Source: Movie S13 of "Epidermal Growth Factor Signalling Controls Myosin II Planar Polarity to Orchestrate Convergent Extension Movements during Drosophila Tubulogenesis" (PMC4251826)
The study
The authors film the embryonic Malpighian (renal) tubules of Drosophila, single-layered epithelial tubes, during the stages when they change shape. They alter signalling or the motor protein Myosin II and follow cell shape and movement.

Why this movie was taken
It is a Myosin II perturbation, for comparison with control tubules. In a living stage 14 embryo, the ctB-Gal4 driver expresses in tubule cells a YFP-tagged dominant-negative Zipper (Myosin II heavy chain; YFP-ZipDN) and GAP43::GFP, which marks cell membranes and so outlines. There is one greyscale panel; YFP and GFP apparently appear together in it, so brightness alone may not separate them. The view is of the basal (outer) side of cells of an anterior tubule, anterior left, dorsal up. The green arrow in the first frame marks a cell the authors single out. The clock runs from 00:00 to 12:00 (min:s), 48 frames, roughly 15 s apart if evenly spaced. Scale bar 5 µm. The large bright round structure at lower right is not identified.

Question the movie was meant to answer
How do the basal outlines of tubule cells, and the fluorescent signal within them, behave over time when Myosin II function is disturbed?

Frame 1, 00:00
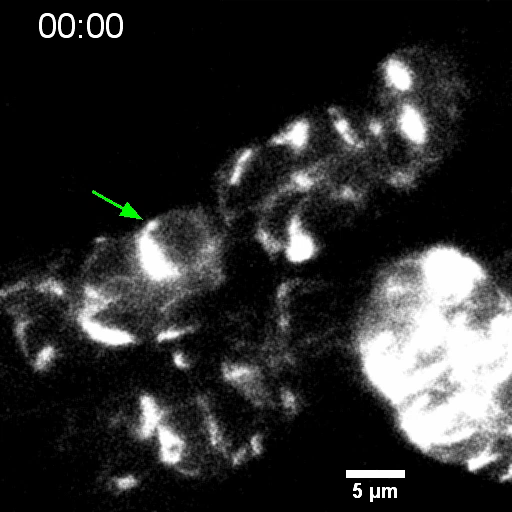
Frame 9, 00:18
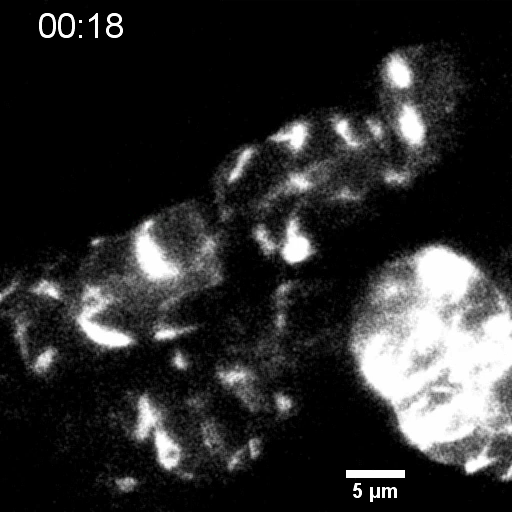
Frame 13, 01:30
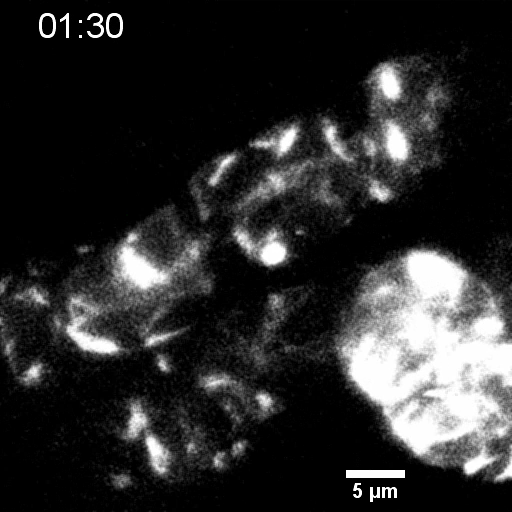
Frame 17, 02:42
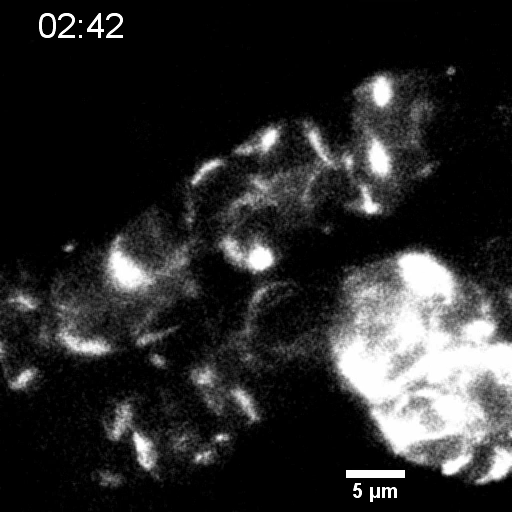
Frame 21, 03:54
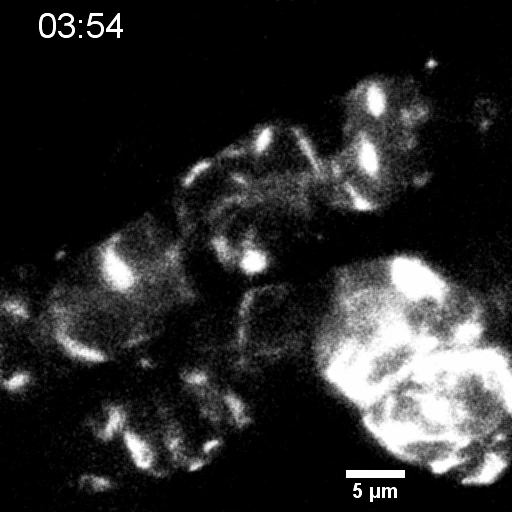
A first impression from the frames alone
One polarised cortical assembly persists for the whole 12 min without a matching contraction. Seen: the dense crescent occupies the same anterior side at 00:00, 05:42, 09:18 and 12:00. It shortens from about 5 to 4 µm early, then alternates between bar and crescent while moving with the tissue, and the cell is not clearly drawn in. Known from the authors' controls, as stated in the notes: proximal myosin crescents form, compact and vanish within about 1-2 min. Inference: the cue that places myosin may be intact while force generation or disassembly is blocked, so that pulse termination itself may need motor activity or actin engagement. YFP and GFP share the channel and the assembly is saturated.

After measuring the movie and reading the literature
Disabled myosin clump stays put for 12 minutes
In one fly kidney-tubule cell making a disabled form of the motor protein myosin, a bright clump stays on the front side of the cell for the whole 12-minute film instead of coming and going every couple of minutes as in normal cells; the authors already say so in the movie caption, and the film cannot show why.

Two things come first. Whether this cell contracts could not be measured, because its far edge is not reliably drawn. And nothing here tests why the clump lasts.

Normal distal tubule cells gather Myosin II at the proximal side of their basal cortex in pulses averaging about 2 min and at most 4.1 min in the authors' 63. Movie S13 films cells making a dominant-negative heavy chain, YFP-ZipDN.

In the one arrowed cell, the bright assembly is present in 41 of 41 distinct frames, never below 56% of its starting peak, and stays on the same anterior side. It shortens from 5.7 to about 4 µm in 3.6 min. Its early dimming mostly follows the field: its signal stays 5.4-6.1 times the rest of the tubule until 9.6 min. It is not alone: 6 of 10 bright structures stay above half their start throughout, while three fade in 10 to 21 of the 41 frames.

The same lifetime rule gives a median of 1-2 min in control Movie S9, still 1.8 min when S9 is brightened to the same clipped fraction. Heavier clipping takes it to 3.6 min, so saturation, which covers 17-43% of the clump, could hide some pulsing. Membrane GAP43::GFP in control Movie S11 also lasts (24 of 25 detections), so persistence cannot identify myosin in this one-colour film. The clump, 2.1-2.8 µm wide, is thicker than S11 membrane edges but no thicker than the hazy membrane signal in S12. I rely partly on the authors' attribution in calling it YFP-ZipDN, at about 75%.

The authors already report it: the caption says basal, proximal YFP-ZipDN accumulation persists throughout 12 min. Figs 5G and S3 show damped shape change in ZipDN cells. Fig S2 shows that control pulses do not clearly match shape in single cells either, so a missing match in one cell would mean little.

The first reader adds that ending a pulse may need motor activity. The labelled molecule is the mutant itself, so an inert aggregate is at least as good a reading. In follicle cells a dominant-negative heavy chain stops basal contraction while a separate myosin reporter keeps oscillating (PMC5865161), which argues against the idea as a general rule. Dominant-negative tools do not specifically disrupt motor activity. Lumps elsewhere in the field also weaken the claim that the placing cue is intact.

So: real in one cell, already in print, ambiguous in meaning. Separately coloured Sqh with FRAP would settle it.

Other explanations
To the identity: folded, oblique or locally dense GAP43::GFP membrane, about 15%; for: GAP43 edges last the whole movie, S12 GAP43 is as wide; against: S11 edges thinner, authors' attribution. Remaining 10%: mixed signal or other. Given that it is ZipDN, why it lasts: (a) inert overexpression aggregate or stable mutant filaments, about 65%; for: thick lumps at several places, 6 of 10 structures above half for the whole movie; against: it bends with the cortex. (b) a normal pulse that cannot end without working heavy chain, about 13%; for: proximal position, control pulses end; against: in follicle cells dominant-negative heavy chain stops basal area change, yet Sqh-mCherry oscillates with normal period and intensity (PMC5865161 Fig 3), though tissue and reporter differ. (c) pulsing continues under the saturation, about 22%; for: clipped pixels, and clipping alone lengthens S9 lifetimes up to 3.6 min; against: unchanged at matched movie-wide clipping. A field-wide focus or brightness dip, which I first proposed for the 3.3 min dip, has mixed support: A and E both reach 0.56 near 3 min, but detrended peaks correlate weakly (A with others -0.03 to 0.41). Frozen display rejected: only frames 1-8 repeat.

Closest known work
PMC4251826 (source; passages read, Figs 5, S2, S3 viewed): same cell, same 12 min persistence. Nearest other: PMC5865161 (opened): dominant-negative heavy chain in follicle cells abolishes basal contraction while Sqh-mCherry oscillates as in controls; same kind of perturbation at a basal cortex, but a separate reporter, another tissue and the opposite dynamics. PMC6857588 (opened, passages): discusses excess NMY-2::mCherry in the C. elegans ring when motor-dead myosin is present; cytokinesis, not pulses. PMC4759631 (opened, passages): Flapwing phosphatase controls initiation and periodicity of basal myosin oscillation. PMC5201417 (opened, passages): dominant-negative approaches do not specifically disrupt motor activity. Left as new: only the untested idea that in tubules pulse ending needs working heavy chain; no new observation.

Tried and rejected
Lifetime as proof of myosin identity: rejected, GAP43 scores the same (24 of 25). The automatic ZipDN lifetime (34/34 censored at search steps of 0.4-1.0 µm) overestimates, since it restarts on whatever is bright and seeded traces B, I, J do fade; used only as a contrast. Cell length across the dark disc: abandoned, far edge jumps between structures. Peak intensity as a pulse readout: clipped. S11 Sqh lifetime: contaminated by yolk and puncta, reported but not relied on. Field-wide dip: weak support. Thickness: supportive only, because S12 GAP43 overlaps it.

